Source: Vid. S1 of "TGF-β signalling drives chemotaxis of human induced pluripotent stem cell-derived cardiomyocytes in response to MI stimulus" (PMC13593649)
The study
The authors differentiate human induced pluripotent stem cells (hiPSCs) into cardiomyocytes in 2D culture, using small molecules (CHIR99021, then Wnt-C59) or a commercial kit, and study how these cells migrate when exposed to homogenate of infarcted rat heart.

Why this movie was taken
It belongs to the basic characterisation of the differentiated cultures, before any migration test; no heart homogenate or wound is mentioned for it. It is a single-panel screen recording of a live microscope display (Invitrogen imaging system), transmitted light, 10x objective, grey scale. The GFP channel is listed on screen but transmitted light is the one selected; no fluorescent marker is described. The menu bars, intensity read-outs and mouse pointer belong to the software, not the sample. Many frames are repeats (about 199 distinct of 706). No clock or scale bar is visible; the cell line, differentiation protocol and exact day of differentiation are not stated.

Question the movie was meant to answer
How do the cells in the differentiated culture behave when left undisturbed, and does any activity differ between parts of the field or over time?

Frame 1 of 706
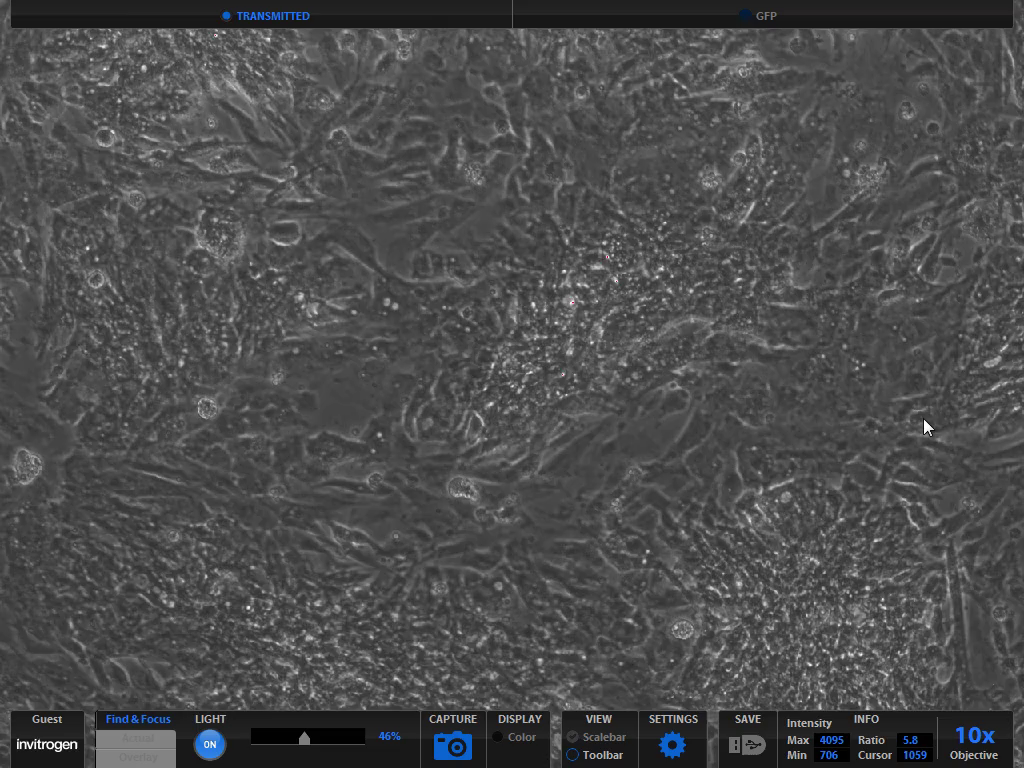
The culture is a confluent, mixed monolayer derived from human iPSCs that were steered toward heart muscle by first activating and then blocking Wnt signalling, or by an equivalent kit. It has sorted into two textures: dense, granular, refractile islands (in the centre, the lower right, the lower left, the left, the upper left and at the right edge of the field), and between them flat, widely spread or elongated cells that form smooth lanes. The islands are probably cardiomyocyte-rich and the lanes probably fibroblast-like or other non-myocyte cells, but without a marker, morphology alone cannot settle this or tell how mature the cells are. Scattered round, bright cells and clumps sit on the sheet, probably loosely attached or dying cells, common in these differentiations.

In hiPSC-cardiomyocytes generally, spontaneous membrane depolarisation opens L-type calcium channels, calcium triggers further release from the sarcoplasmic reticulum, and sarcomeres shorten until SERCA and Na/Ca exchange clear the calcium. Gap junctions carry the impulse to neighbours, so a connected island can beat as a unit while non-myocytes are passively tugged or separate one island from another.

The undisturbed recording therefore tests whether the cells contract on their own, and whether islands share a rhythm. This single still shows a confluent, attached culture with no wound; it cannot yet show whether any region is beating.

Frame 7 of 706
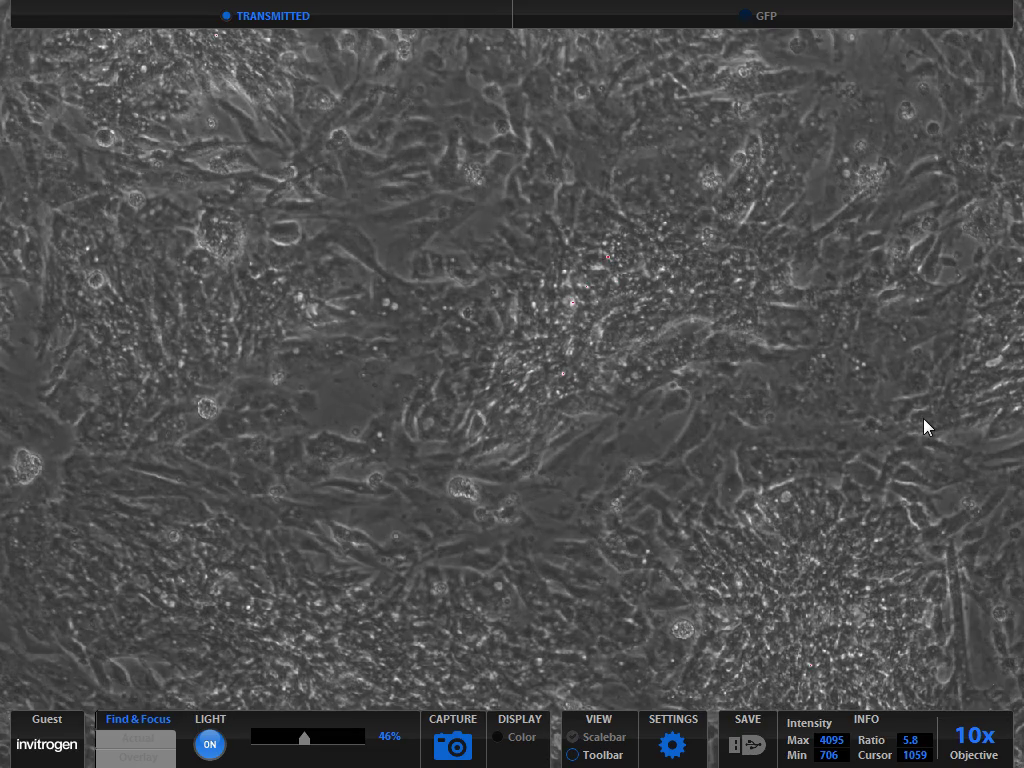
The central island has begun to contract. Granules on its lower-left flank move together up toward the island's middle, away from the flat lane beneath, and a dense patch at the right edge of the field starts to move in the same frames. Joint movement of many granules toward one point, while loose clumps on the sheet stay put, fits sarcomeres shortening in coupled cardiomyocytes. Stage drift would carry every cell the same way, and a refocus would not produce a directed pull.

The other dense areas lag. The left and upper-left patches have barely started and the large lower-right island is still at rest, after a small residual movement between the first two images that is probably the tail of an earlier relaxation. The centre and right edge therefore lead, either because the impulse reaches them first or because they shorten faster under less load; one onset cannot tell these apart.

The lane cells nearest the central island are slightly pulled, and show no migration of their own.

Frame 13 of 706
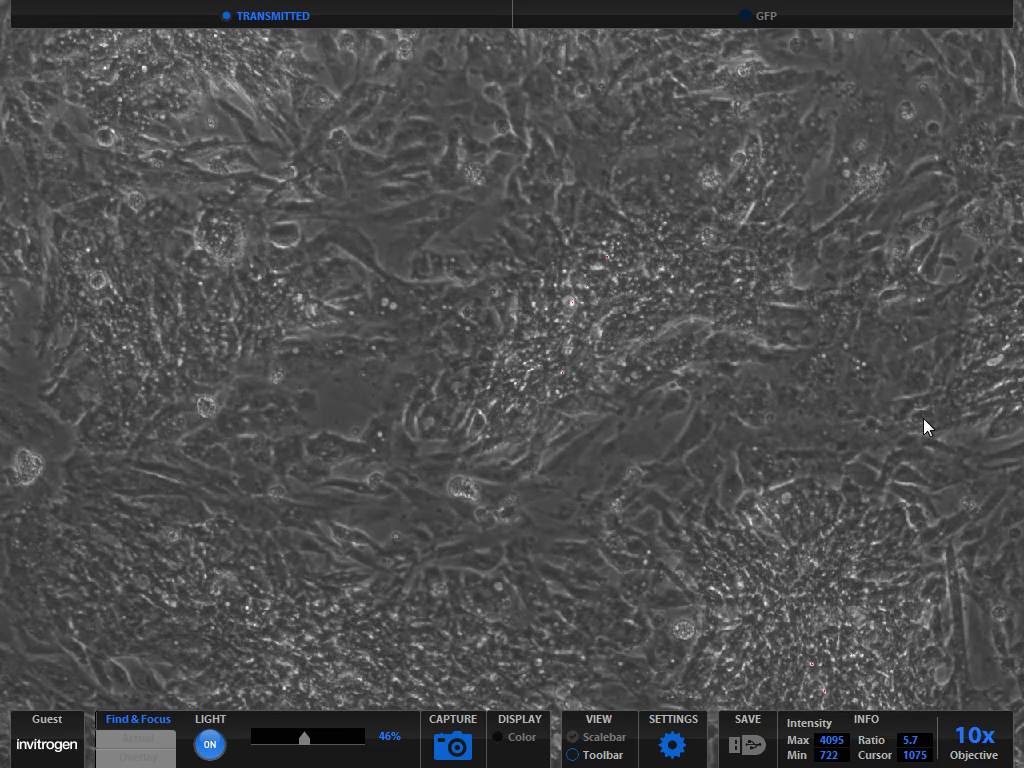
All the dense islands are now contracted together. The lower-right island goes from rest to full shortening within about two to four frames: its granules draw into streaks that converge on its upper-middle, and a few become bright enough to saturate as the sheet thickens or tilts. The upper-left, left and lower-left patches close at nearly the same time, while the central island and the right-edge patch, which had already started, complete their shortening.

Each island pulls toward its own interior, and locally the sheet loses roughly 5–9% of its area, while the flat lanes between are slightly stretched. This pattern identifies the converging, streaked texture as the contracted state: coupled cardiomyocytes shorten, and the well-anchored lane cells take up the strain.

The central island is not quieter than the rest; its lower-left flank makes one of the largest excursions in the field. Several islands separated by lanes contract in the same beat with a short, ordered lag, so they probably share one impulse, although mechanical pulling between neighbours could also help and no voltage or calcium signal was recorded.

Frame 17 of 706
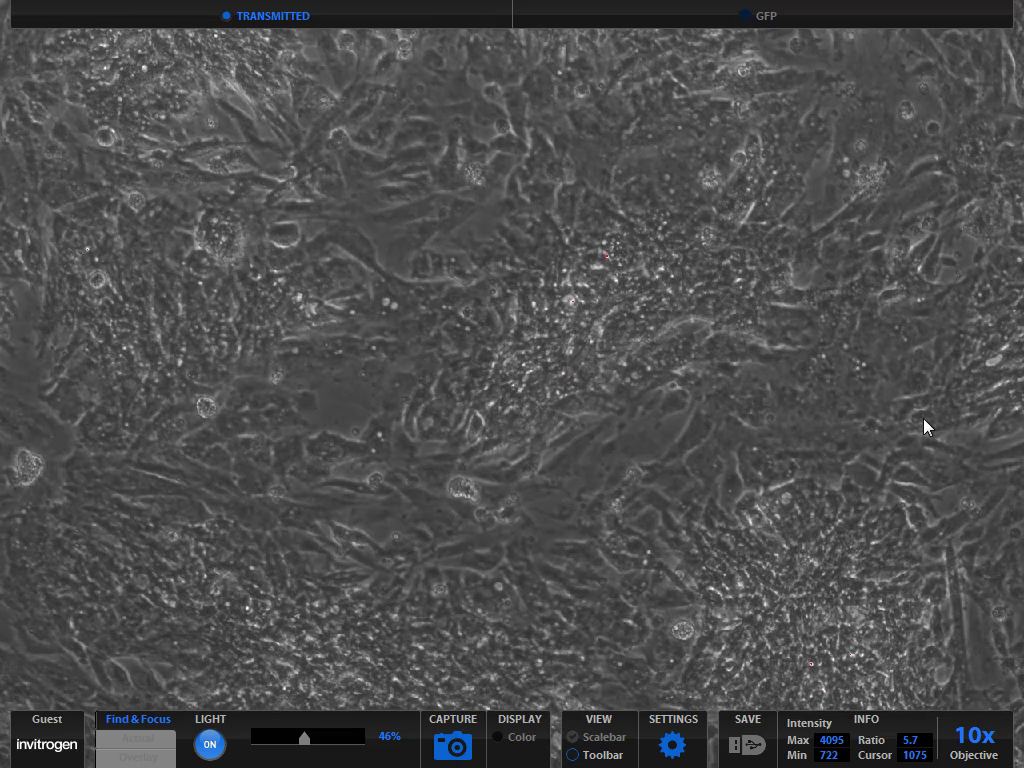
The central island is relaxing first. Its lower-left flank falls back by more than half of its shortening, mostly in a single late step, and short bright streaks there break into finer, less aligned granules. As calcium is cleared and cross-bridges detach, stretched anchors and lane cells pull the sheet back out. The right-edge patch has also begun to return, by about a third.

The lower-right and lower-left islands are still almost fully contracted, and the left and upper-left patches have only started to slacken. The lower-right island's converging streaks are therefore still active shortening laid over its radial architecture.

The region that began the beat early thus also ends it early. An impulse that arrives first there would give this order. The centre also stays short for less time than the lower right, so a briefer calcium transient or a stiffer surround that recoils faster may contribute.

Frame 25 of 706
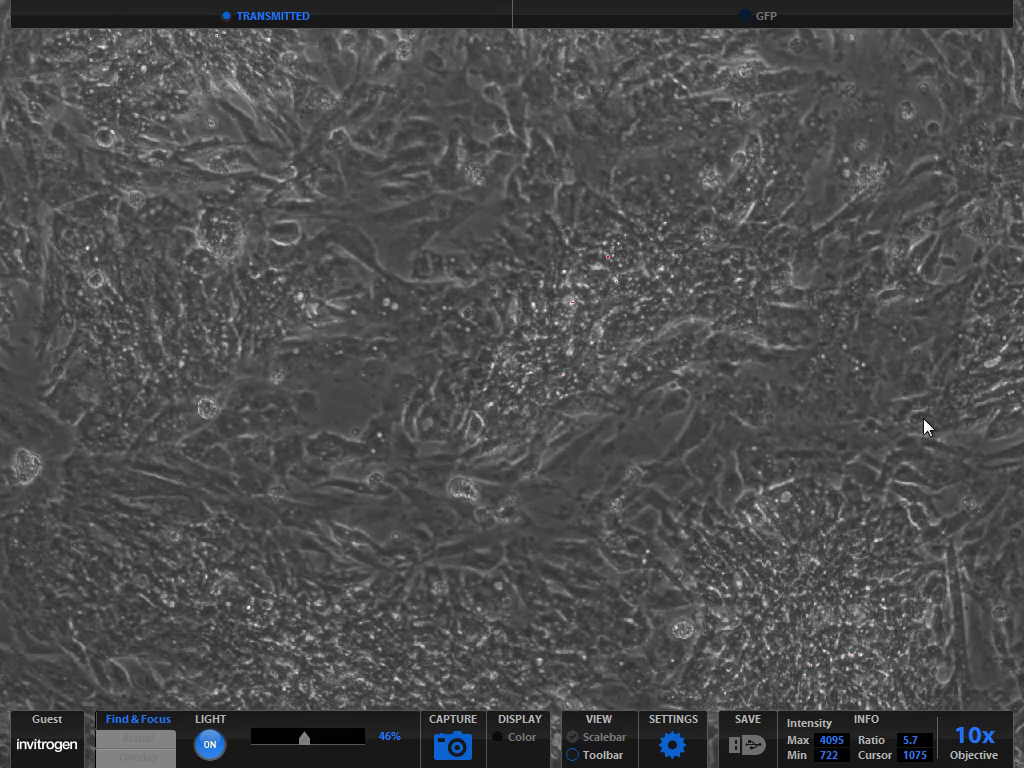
The whole field relaxes and comes to rest. The lower-right island's inward-drawn streaks open into shorter, rounder granules, and the upper-left, left, lower-left and right-edge patches spread back in the same few frames. The central island, which had started earlier, only finishes its return, so it appears to change little here. By the end of the interval every island lies within a few per cent of its position before the beat.

That full recoil completes one contraction cycle: cardiomyocytes clear calcium and release cross-bridges, and the anchored rims and stretched lane cells restore the sheet. A focus change would not return each island along its own converging lines. The lower-left island and the upper-left patch are the last to let go, which, with the early centre, keeps the same broad order from start to end of the beat.

The islands therefore do not act as opposed regions in which one pulls while another slackens; they shorten and lengthen together with small lags.

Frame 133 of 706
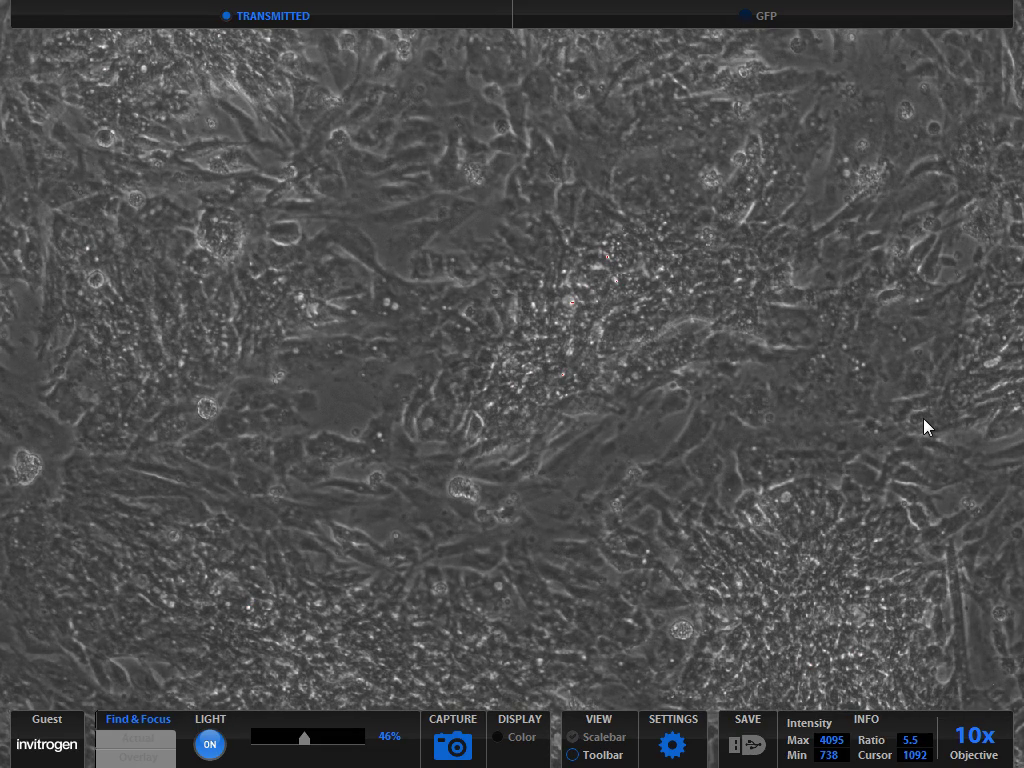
The culture beats spontaneously, as several islands sharing one rhythm. At least four further contractions occur in this interval, the well-sampled early ones about 23–24 frames apart, and in each the central, left, upper-left, lower-left, lower-right and right-edge islands shorten in the same beat. Shortly before this frame the islands were fully contracted; now they are close to rest, with only a slight residue in the left and upper-left patches. Toward the end the display holds each image for about 14 frames, so some beats probably went unrecorded.

Tightening followed by full return favours cycles of calcium release and reuptake in coupled cardiomyocytes, although no calcium signal was recorded. A radial pattern persists in the lower-right island when it is slack, so part of the convergence is fixed architecture, with active shortening added on top.

The islands return to the same places without tearing or detachment, so their rims and lanes probably anchor and re-stretch them. A few loose round cells on top have moved slightly without coming back, a slow creep separate from the beat.

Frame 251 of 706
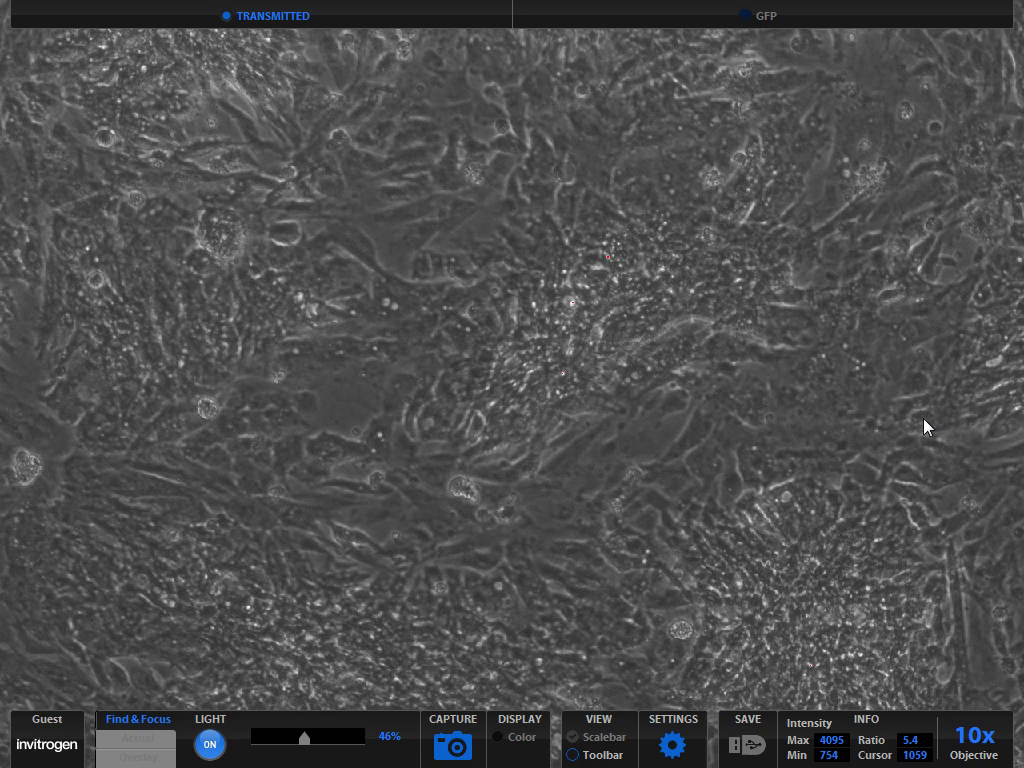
A new beat is just starting here, and it starts in the same place as before. The central island's lower-left flank and the right-edge patch are already about half shortened, the left and upper-left patches have barely begun, and the lower-right island is still at rest. In the preceding image all the islands were contracted, with the lower-right granules drawn into coarse, bright points, so its finer texture now is the slack state between two beats.

The refractile cell in the right-edge patch that seems to have come only partway back is therefore probably being pulled again by the next contraction, not lagging in the last one. The repeated lead of the centre and right edge suggests that the impulse arises in or near that band and then reaches the other islands; earlier shortening under lighter load remains possible.

The display held each image for about 14 frames, so only some of the beats are visible and their rate cannot be read. Island positions and radial architecture are preserved, so repeated loading has caused no visible detachment.

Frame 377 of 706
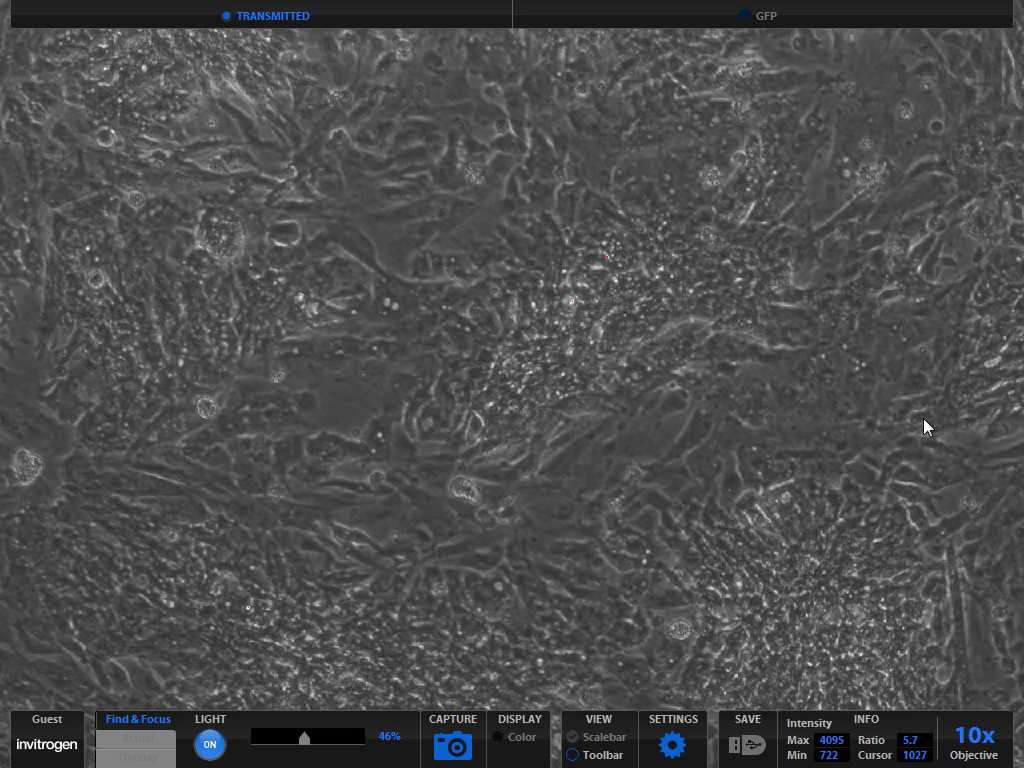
The islands are near the end of a relaxation, and the shared beat is unchanged in form. In the latest cycle the centre and right edge shorten first, the lower-right island follows by one to two frames and holds its sharp, converging radial pattern, and then every island opens out into a finer, more crowded texture. Only the lower-left and upper-left patches still keep about a third of their shortening here.

The sharp radial state is the contracted one: granules move inward and the island loses area when it appears, and the lanes give when it does. It lasts about 12 frames of a cycle of about 22, so the islands spend slightly more than half of each beat shortened; a slow calcium decline could do this, but nothing here measures it.

The last few beats, sampled again in nearly every frame or two, come about 20–22 frames apart, with the same excursion as at the start, so there is no mechanical fatigue. Small round cells in the upper right lie further along than before and have not swung back, so they creep over the sheet and are not simply tugged by the beat.

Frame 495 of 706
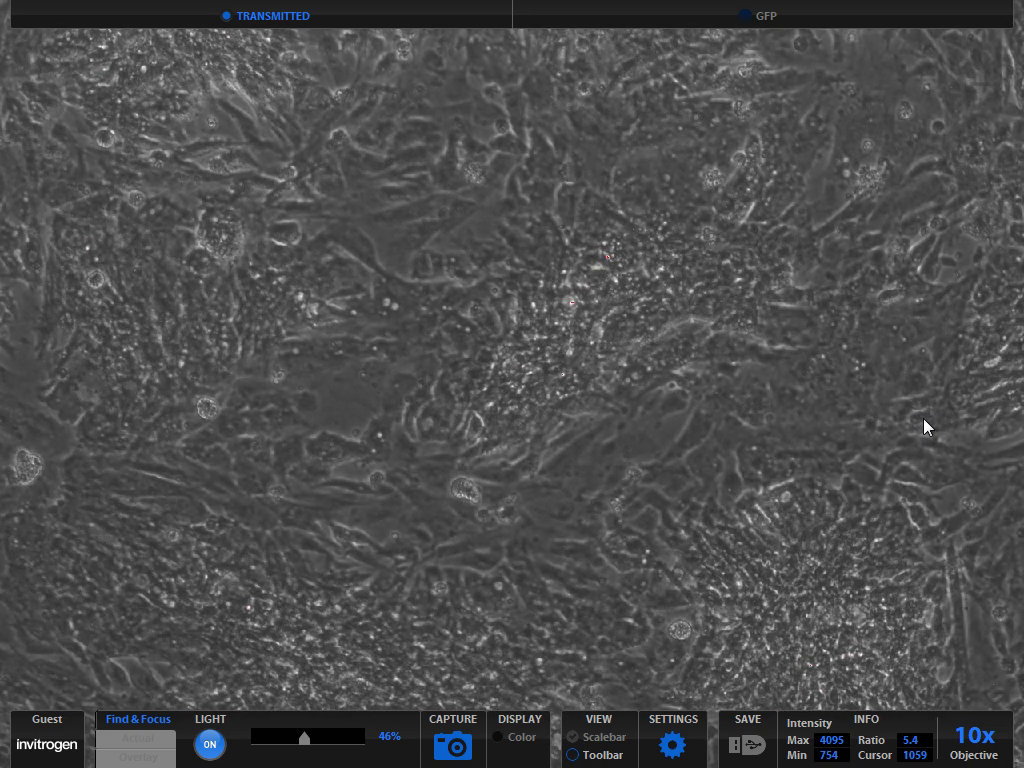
The culture has gone through five more beats and is again fully relaxed in every island. Its cardiomyocytes go from a crowded resting texture to a sharp, converging one, hold it for about half of the cycle, and return to the crowded texture in the same places. The sheet thus follows a repeatable path, as expected if each impulse recruits largely the same coupled cells.

The order is also repeatable: the central island and the right-edge patch shorten first in each beat, the left, upper-left and lower-left patches follow, and the lower-right island is slightly later; the centre then relaxes first. A fixed order, beat after beat, fits one impulse spreading from or near the centre-to-right band better than islands firing independently.

The beats are spaced about 22 frames apart at first and about 24 later. This could be a slight slowing, but the uneven frame capture could produce it too. The excursion of each island is undiminished. Loose round cells in the upper right and the clump at the lower-right border continue to creep in different directions, while the sheet under them stays in place.

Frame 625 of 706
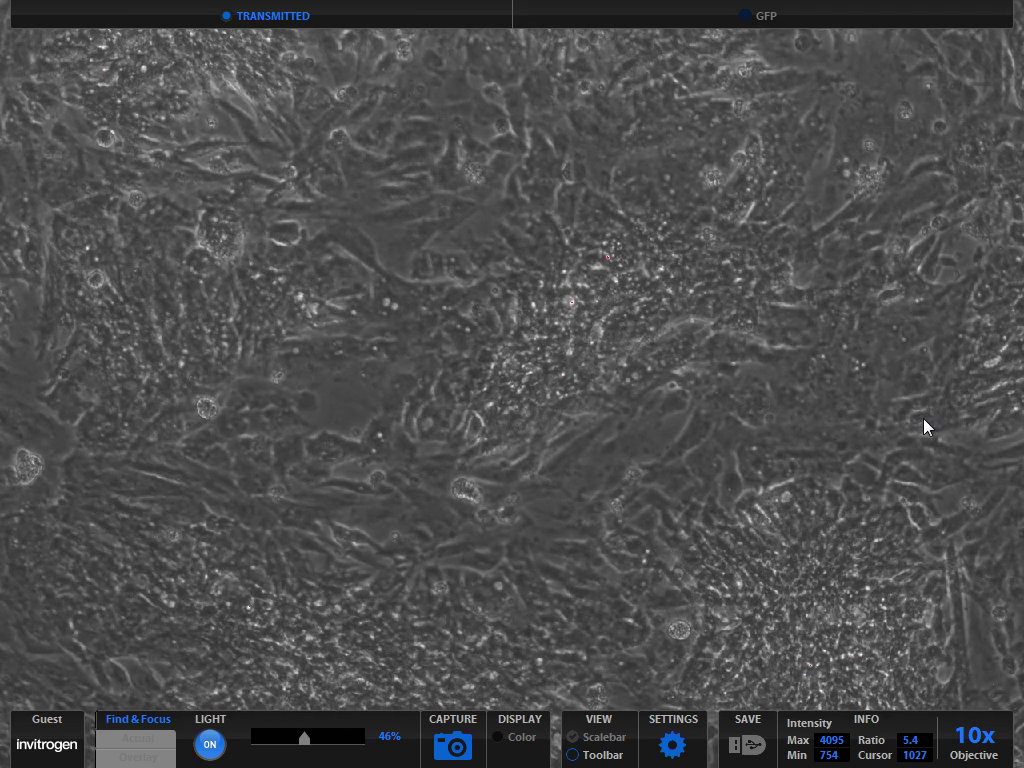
The islands complete another five beats and are at rest again, with no visible loss of function, so the cardiomyocytes are probably still restoring calcium and membrane potential between beats. In the latest cycle the centre and right edge lead, all islands reach their full shortening, and the lower-right granules gather into the converging pattern before spreading back to the finer resting texture. One low granule saturates around the contracted phase, as the thicker or tilted sheet refracts more light.

The beats are about 23–28 frames apart, less even than before; image updates were sparse in the middle of the interval, so this does not establish arrhythmia.

The previous note's frame and this one were both at rest, yet the border clump has moved one way and small cells in the upper right another. These shifts are therefore not beat phase or tugging. They are a slow creep of loosely held cells over a sheet that stays put; because directions differ, a single flow of the medium or stage drift explains them poorly.

